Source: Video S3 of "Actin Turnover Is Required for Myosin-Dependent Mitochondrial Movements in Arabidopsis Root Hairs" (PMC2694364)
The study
The authors film mitochondria and actin filaments in living root hairs of Arabidopsis thaliana seedlings, at different growth stages and after short treatments with drugs acting on actin, myosin or microtubules, and measure how individual mitochondria move.

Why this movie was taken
It belongs to the part where both structures are imaged together in the same cell. The seedlings stably express GFP-FABD2, a reporter that labels actin filaments (green); mitochondria are stained with the vital dye MitoTracker Red CMXRos (red). No drug treatment is mentioned for this movie. It is a single two-colour panel showing a small, highly magnified area, taken by spinning disc confocal microscopy. The matching figure says each picture is a flat merged projection of 14 optical sections. Frames are 3.5 s apart, 32 frames, total time given as 112 s. There is no scale bar or clock in the frames.

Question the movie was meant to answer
How does the motion of a mitochondrion over time relate, if at all, to the arrangement and changes of the actin filaments near it?

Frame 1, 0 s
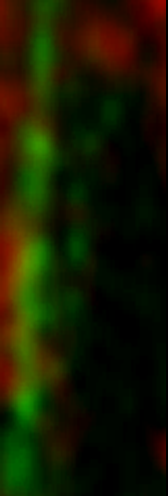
This is a small stretch of a living root hair, a tubular epidermal cell in which actin serves as the main track for organelle traffic. In plant cells generally, myosin XI motors carry organelles along actin bundles and the moving organelles drag cytoplasm with them, while microtubules more often influence direction and positioning. Mitochondria supply ATP for this transport and for growth, so where they travel and pause matters to the cell. GFP-FABD2 binds along the sides of actin filaments, and MitoTracker enters mitochondria that maintain a membrane potential. The movie asks whether a mitochondrion's speed, direction and stops follow the actin beside it, and whether changes in that actin change the motion.

At the start, the cell has one dominant actin strand, probably a bundle, with uneven FABD2 signal along its length. A weaker, broken row of actin signal lies beside it, perhaps a thin strand weaving through different depths. Mitochondria crowd along one flank of the main bundle and partly overlap it, while another lies apart from it near one end of the field. The actin-poor region across from the bundle could be vacuole or sparsely labelled cytoplasm. Overlap in this flattened projection shows proximity, not attachment, and a single frame cannot show which mitochondria are moving.

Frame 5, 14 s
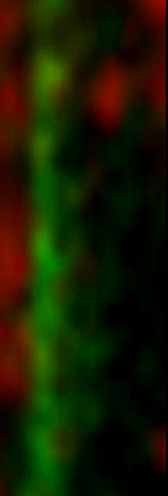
The actin array reorganises within seconds while most nearby mitochondria stay put. The main bundle straightens, and its lower half swings sideways, away from the flanking mitochondria. They overlap it less by 14 s, so they were probably not all firmly attached to it. The weaker actin row briefly forms a nearly continuous thin strand beside the bundle at 4–7 s, then breaks into faint patches. It may have zippered into the approaching bundle, been pulled sideways by streaming, or come apart; these frames cannot separate those possibilities.

The isolated mitochondrion does travel. It hardly advances over the first 4 s, makes a step of about half its length by 7 s, then creeps on, lying more lengthwise by 14 s. Its path runs roughly parallel to the main bundle but clear of it, beside only faint FABD2 signal. Myosin could be carrying it on fine filaments too dim to resolve, or streaming cytoplasm could be carrying it. One step cannot link its motion to the actin changes.

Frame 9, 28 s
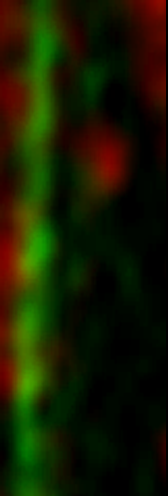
The isolated mitochondrion keeps travelling in the same direction along the hair, covering about one body length in 14 s. It alternates smaller advances (14–18 and 21–24 s) with larger ones (18–21 and 24–28 s), and it veers slightly away from the main bundle, then back toward it. Such uneven progress fits a myosin-driven organelle engaging successive fine filaments, but streaming or jostling could also produce it. A faint FABD2 patch lies just ahead of it at 18 s, and weak signal touches its flank by 28 s. These are hints of nearby fine actin, too dim and transient to call a track.

The main bundle stays continuous, but its lower half swings back toward the flanking mitochondria at 24–28 s, restoring some of the overlap lost earlier. Those mitochondria barely shift lengthwise. Swinging of the bundle therefore does not by itself set them travelling, and proximity to thick actin does not guarantee transport; they may be tethered, or simply not engaged by motors.

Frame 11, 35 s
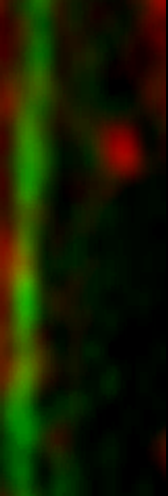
The isolated mitochondrion stops progressing along the hair and is displaced sideways instead. By 32 s it has moved away from the main bundle by roughly its own width and lies obliquely. By 35 s it has come about halfway back, rounder and slightly behind its earlier lengthwise position. A shift and partial return within 7 s argues against steady motor-driven travel on one straight track. Probably it lost or switched its hold on fine actin, or a tether or local streaming pulled it across. Its rounder outline could be tilting in depth rather than shortening.

Faint FABD2 signal forms a strand-like streak behind it at 32 s and fades by 35 s, when weak signal lies on its bundle-facing side. Remodelling of fine actin could therefore accompany the change in motion, but the signal is too dim to show cause.

The main bundle bows further toward the flanking mitochondria by 35 s, and they still do not travel, consistent with the earlier reading that nearby thick actin alone does not drive transport.

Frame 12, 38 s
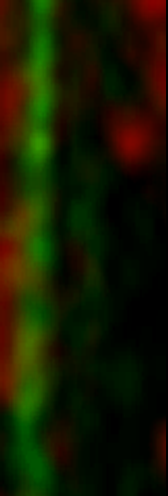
The isolated mitochondrion keeps slipping backward along the hair, toward the mitochondria at the nearby edge of the field, while shifting by roughly a third of its width away from the main bundle. The backward step is only about a fifth of its length, but it continues the retreat begun by 35 s, so two steps in a row run against its earlier travel. The sideways part reverses the shift of 32–35 s, which suggests a loosely held organelle wobbling about a tether or pushed by local streaming; brief engagement with fine actin of another polarity is also possible. Its outline is rounder, and its MitoTracker signal returns to about its 28–32 s level after brightening at 35 s, so tilt or depth explains the change better than a loss of membrane potential.

The weak FABD2 signal on its bundle-facing side at 35 s has largely gone, while faint patches now form a broken row between it and the main bundle. Fine actin may be rearranging there, but no continuous track reaches the mitochondrion.

The main bundle's lower half swings back away from the flanking mitochondria and its FABD2 signal dims there, probably through a change in depth or looser packing. Those mitochondria remain in place, again showing that bundle movement and mitochondrial travel can be uncoupled.

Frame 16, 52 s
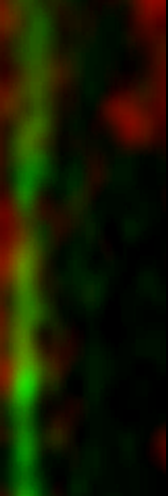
The isolated mitochondrion completes a clear retreat and then rocks in place. It backs by about half its length by 42 s, which leaves it nearly one body length behind its 28 s position, still far from the main bundle. It then moves forward by roughly a third of its length by 49 s and slips most of the way back by 52 s. A reversal built from several small steps, with the long axis turning from oblique to nearly lengthwise and back to oblique, looks like a loosely tethered organelle jostled or carried by local cytoplasm. Brief, competing pulls from myosins on unresolved filaments of opposite polarity could do the same. Its MitoTracker signal stays within its usual range, so nothing points to lost membrane potential.

Fine actin stays unstable: weak FABD2 patches form an interrupted strand between mitochondrion and bundle at 42–46 s, then break up. No clear track reaches the mitochondrion, which may help explain why it does not progress.

The main bundle persists, its upper half shifting toward the flanking mitochondria by 52 s. A bright FABD2 focus lower down strengthens from 46 s, perhaps where filaments overlap or bundle more tightly. The flanking mitochondria show no sustained travel.

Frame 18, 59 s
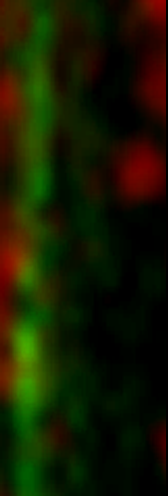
The isolated mitochondrion breaks out of its rocking and resumes travel along the hair, away from the mitochondria at the nearby end. It advances by about a third of its length by 56 s and roughly two-thirds by 59 s, about one body length in 7 s, and shifts away from the main bundle in the second step. This mostly regains ground lost in its retreat: at 59 s it lies only slightly beyond its 28 s position. Two consecutive steps in one direction suggest renewed myosin engagement or release from a tether. Mitochondria at the cell side hardly move, arguing against bulk flow of the whole region.

Fine actin changes at the same time: a beaded FABD2 strand appears between mitochondrion and bundle at 56 s, then spreads into a faint oblique band by 59 s. It runs beside the mitochondrion without visibly touching it, so this is coincidence in time, not proof of a track.

The main bundle's upper half swings away from the flanking mitochondria, and FABD2 signal weakens partway down, perhaps through local loosening or bending in depth. Those mitochondria still do not travel.

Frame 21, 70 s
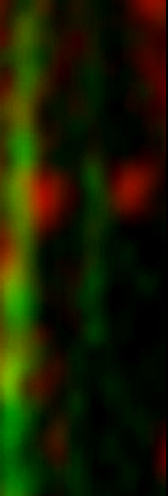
Fast transport now appears along the main bundle. A bright mitochondrion overlaps the bundle's upper half at 66 s, and by 70 s a similar one lies against its inner side, about two body lengths farther along. If these are the same organelle, it went much faster than the isolated mitochondrion, in the direction that one had been travelling. It is brighter than the stationary mitochondrion on the opposite flank at that level, which still lies there at 70 s, so the runner more probably came from another depth or from outside the field. Myosin-driven movement along the bundle is the likeliest explanation, though two different mitochondria surfacing in turn remain possible. Thick actin may therefore support rapid runs while other adjacent mitochondria, still nearly stationary, remain unengaged.

The isolated mitochondrion largely pauses until 66 s, then shifts slightly forward and toward the bundle. Faint FABD2 signal beside it resolves into a narrow, beaded strand by 70 s, probably fine filaments gathering or coming into alignment. The strand does not visibly touch it. The main bundle again swings toward its flanking mitochondria, most strongly in its lower half, without setting them travelling.

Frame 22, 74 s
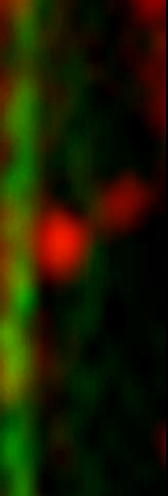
The fast mitochondrion keeps travelling along the hair but slows and begins to leave the main bundle. It covers a little under its own length in this interval, against about two body lengths inferred for the previous one, and its centre shifts into the gap between the bundle and the fine strand. Its edge still meets the bundle, so it may be losing its hold there or being handed over to finer actin; drag or crowding could also slow it. Its MitoTracker signal is much brighter and rounder, probably because tilt or depth changed, or because a second mitochondrion overlaps it in this projection; a sudden rise in membrane potential is less likely.

The isolated mitochondrion also shifts slightly forward and toward the bundle, now lying obliquely with one end pointing at the newcomer. Both moving the same way could mean shared streaming or a common actin path, but their unequal steps argue against simple bulk flow.

The narrow FABD2 strand between them weakens and widens into patches as the faster mitochondrion approaches. It may have been displaced or come apart, but cause and effect cannot be separated here.

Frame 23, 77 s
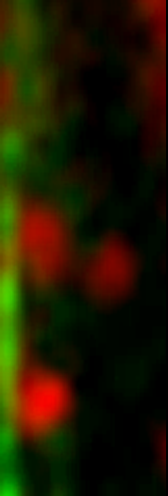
Transport along the main bundle picks up again, most likely by the same fast mitochondrion. An equally bright mitochondrion now lies about three body lengths farther along, still touching the bundle, so the slowing at 74 s was probably a pause rather than loss of its track. A dimmer mitochondrion occupies almost the place it left, perhaps a follower on the same path. It is about as bright as the runner was at 70 s, so two organelles may have overlapped at 74 s, or the first may have stayed and dimmed while another arrived from a different depth.

The isolated mitochondrion makes its largest single step so far, somewhat more than one body length in the same direction. Synchronous advances could reflect drag from myosin-driven cargo, but the unequal steps and nearly stationary mitochondria at the cell side argue against uniform flow.

Fine actin thins out as these organelles pass: FABD2 signal in the cytoplasm beside the bundle falls by over a third, leaving scattered patches, while the lower bundle brightens. The bundle also swings toward its flanking mitochondria. Fine filaments may have been swept into it or come apart; a depth shift is possible, although the stationary mitochondria keep their brightness. The bundle's upper FABD2 signal weakens and spreads, perhaps through loosening or a change in depth.

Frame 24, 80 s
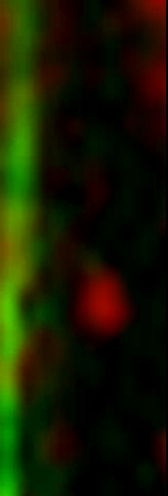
Fast traffic along the main bundle clears this stretch of cytoplasm, and the fine actin there is largely gone too. The leading bright mitochondrion is no longer beside the lower bundle. At its earlier speed it could have run out of the field in one interval, though sinking out of the imaged depth would look similar. Its dimmer follower has also vanished from its position. Weak MitoTracker signals beside the lower bundle and a little farther along match faint organelles seen at those places earlier, so they need not be either runner.

FABD2 signal in the cytoplasm beside the bundle falls again, to well under half its 74 s level, while the bundle itself brightens. Fine filaments may have been gathered into the bundle or depolymerised, although a shift in depth of the actin is hard to exclude. The isolated mitochondrion still advances by about two-thirds of its length and drifts toward the bundle, with only a faint FABD2 patch at its trailing end, so its travel does not need fine actin bright enough to detect here. Its shorter step favours individual motor engagement over uniform streaming.

The bundle's upper half moves away from its flanking mitochondria and its signal becomes continuous again, so the weakening at 77 s was brief, more likely bending in depth than lasting disassembly.

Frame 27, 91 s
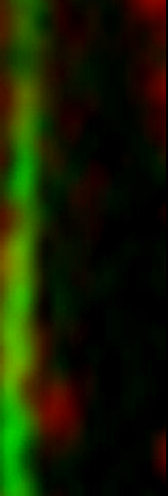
The isolated mitochondrion now travels steadily toward the main bundle and meets it, its clearest approach to thick actin so far. It covers about two body lengths in 10 s and crosses toward the bundle, with the largest step and sideways shift at 84–88 s. By 91 s its MitoTracker signal borders the bundle. The bundle also bends inward, but by much less, so the mitochondrion did most of the moving. Mitochondria at the opposite side of the cell stay nearly still, which argues against bulk flow of the whole region; local motor traction or local streaming remains possible.

This sustained travel happens while fine actin is scarce: FABD2 signal in the surrounding cytoplasm stays low, apart from a brief patch ahead beside the bundle at 84 s. Meanwhile the lower bundle brightens further, which may mean that filaments are packing into it, or that it lies better in view. If the mitochondrion is riding actin, its track is too faint to see here. Reaching the bundle has not produced a fast run: the last step is shorter. Its broad, irregular signal at 88 s probably includes the faint mitochondrion already beside the bundle.

The bundle's bend exposes flanking mitochondria more clearly, yet they still do not travel.

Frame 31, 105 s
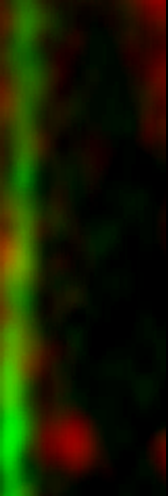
The isolated mitochondrion's contact with the main bundle proves brief: it makes one more advance, then stalls and moves away. It travels over half its length along the bundle by 94 s, still bordering it, but makes no net progress afterward. By 105 s it has drifted sideways by up to about half its width, opening a narrow gap, while the lower bundle barely moves and keeps the strong FABD2 signal it has gained. Thick, bright actin alongside was therefore not enough to capture it for a fast run like those inferred at 66–77 s. Probably its myosins did not engage the bundle, or it was held or pulled by finer filaments or a tether; only faint FABD2 patches lie nearby, and the fine actin lost by 80 s has hardly recovered.

Its MitoTracker signal broadens and dims at 94–98 s, then becomes compact and bright again, more consistent with tilting or depth change than altered membrane potential.

A dimmer mitochondrion separates clearly behind it at 94 s. Faint organelle signal was seen near that place earlier in the movie, so it is probably a resident that the traveller passed rather than a companion. It lingers beside the bundle, and the flanking mitochondria also stay put.

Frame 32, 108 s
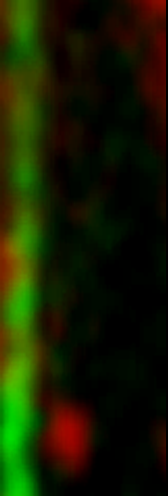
The isolated mitochondrion stays stalled beside the main bundle, pivoting rather than travelling. It slips back by roughly a seventh of its length, little more than jitter, but its MitoTracker outline narrows and turns more lengthwise, nearly parallel to the bundle. Pivoting in place fits an organelle held at one point or loosely confined by cytoplasm, without a productive myosin pull; a tilt in depth could look similar.

The lower bundle bends slightly toward it, and its FABD2 signal stays as strong as before. A narrow gap remains and no run begins, so actin moving closer is again not enough to start transport. Only faint, scattered FABD2 patches lie elsewhere nearby.

The dimmer mitochondrion behind it fades to weak signal beside the bundle, so it may have sunk in depth or moved behind the bundle. The flanking mitochondria still show no clear travel.

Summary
Myosin XI motors, known from other plant cells, carry organelles along actin, so a mitochondrion's motion depends on which filaments it can engage. In this root hair one dominant actin bundle persists for 108 s, shifting sideways, while fine actin beside it appears and fades within seconds. Mitochondria flanking the bundle hardly travel. An isolated mitochondrion follows a stop-and-go path: it advances at 4–28 s, is pushed aside and retreats nearly one body length by 42 s, rocks until 52 s and regains the lost ground by 59 s. It makes its largest step at 74–77 s and covers about three and a half body lengths more by 94 s, meeting the bundle at 91–94 s. It then stalls, pivoting beside it by 108 s, about seven body lengths from its start. At 66–77 s a bright mitochondrion, probably a single one, apparently runs much faster along the bundle. As it passes, fine FABD2 signal falls to less than half by 80 s and stays low, while the lower bundle brightens. Tethers, streaming and motor engagement probably all contribute, but this movie cannot separate them.

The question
The movie answers partly. Motion broadly follows actin orientation: the isolated mitochondrion travels mostly parallel to the bundle, in one case backward, and the fastest inferred runs lie along it (66–77 s). Proximity alone does not predict movement, because flanking mitochondria stay put throughout and the isolated one stalls beside the bundle (94–108 s). Bundle swings usually leave nearby mitochondria in place. Small fine-actin changes sometimes coincide with changes in motion, such as the strand seen as travel resumes (56–59 s). The largest actin change, loss of fine signal and brightening of the bundle from 74 to 84 s, coincides with the isolated mitochondrion's fastest sustained travel (74–94 s). More visible fine actin therefore did not mean faster motion. These are coincidences in a flattened projection, so they do not establish cause.

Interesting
1. Mitochondria beside one bundle behave differently, some stationary and one apparently running. Stationary ones may be tethered or lack engaged motors. Confidence is high that they differ, low on why. Imaging myosin XI or microtubules with mitochondria, and comparing myosin mutants and microtubule depolymerisation, would test this.

2. The isolated mitochondrion travels where little actin is visible, and reverses once. It may use filaments too fine to detect, of mixed polarity, or be carried by streaming. Confidence is high for the observation, low for the mechanism. More sensitive actin imaging in depth, alongside an inert tracer for flow, could distinguish these.

3. Fine actin thins as the fast mitochondrion passes, and the bundle brightens. Filaments may be swept into the bundle, or turnover or a depth shift may simply coincide; stationary mitochondria keep their brightness, which argues against a general loss of focus. In leaf cells, more actin bundling has been proposed to favour faster, longer organelle runs (PMC13680970), which would fit. Confidence is high for the signal change, low for cause, from one event. Faster volumetric imaging of many passages, with filaments stabilised or myosin inhibited, would test the link.

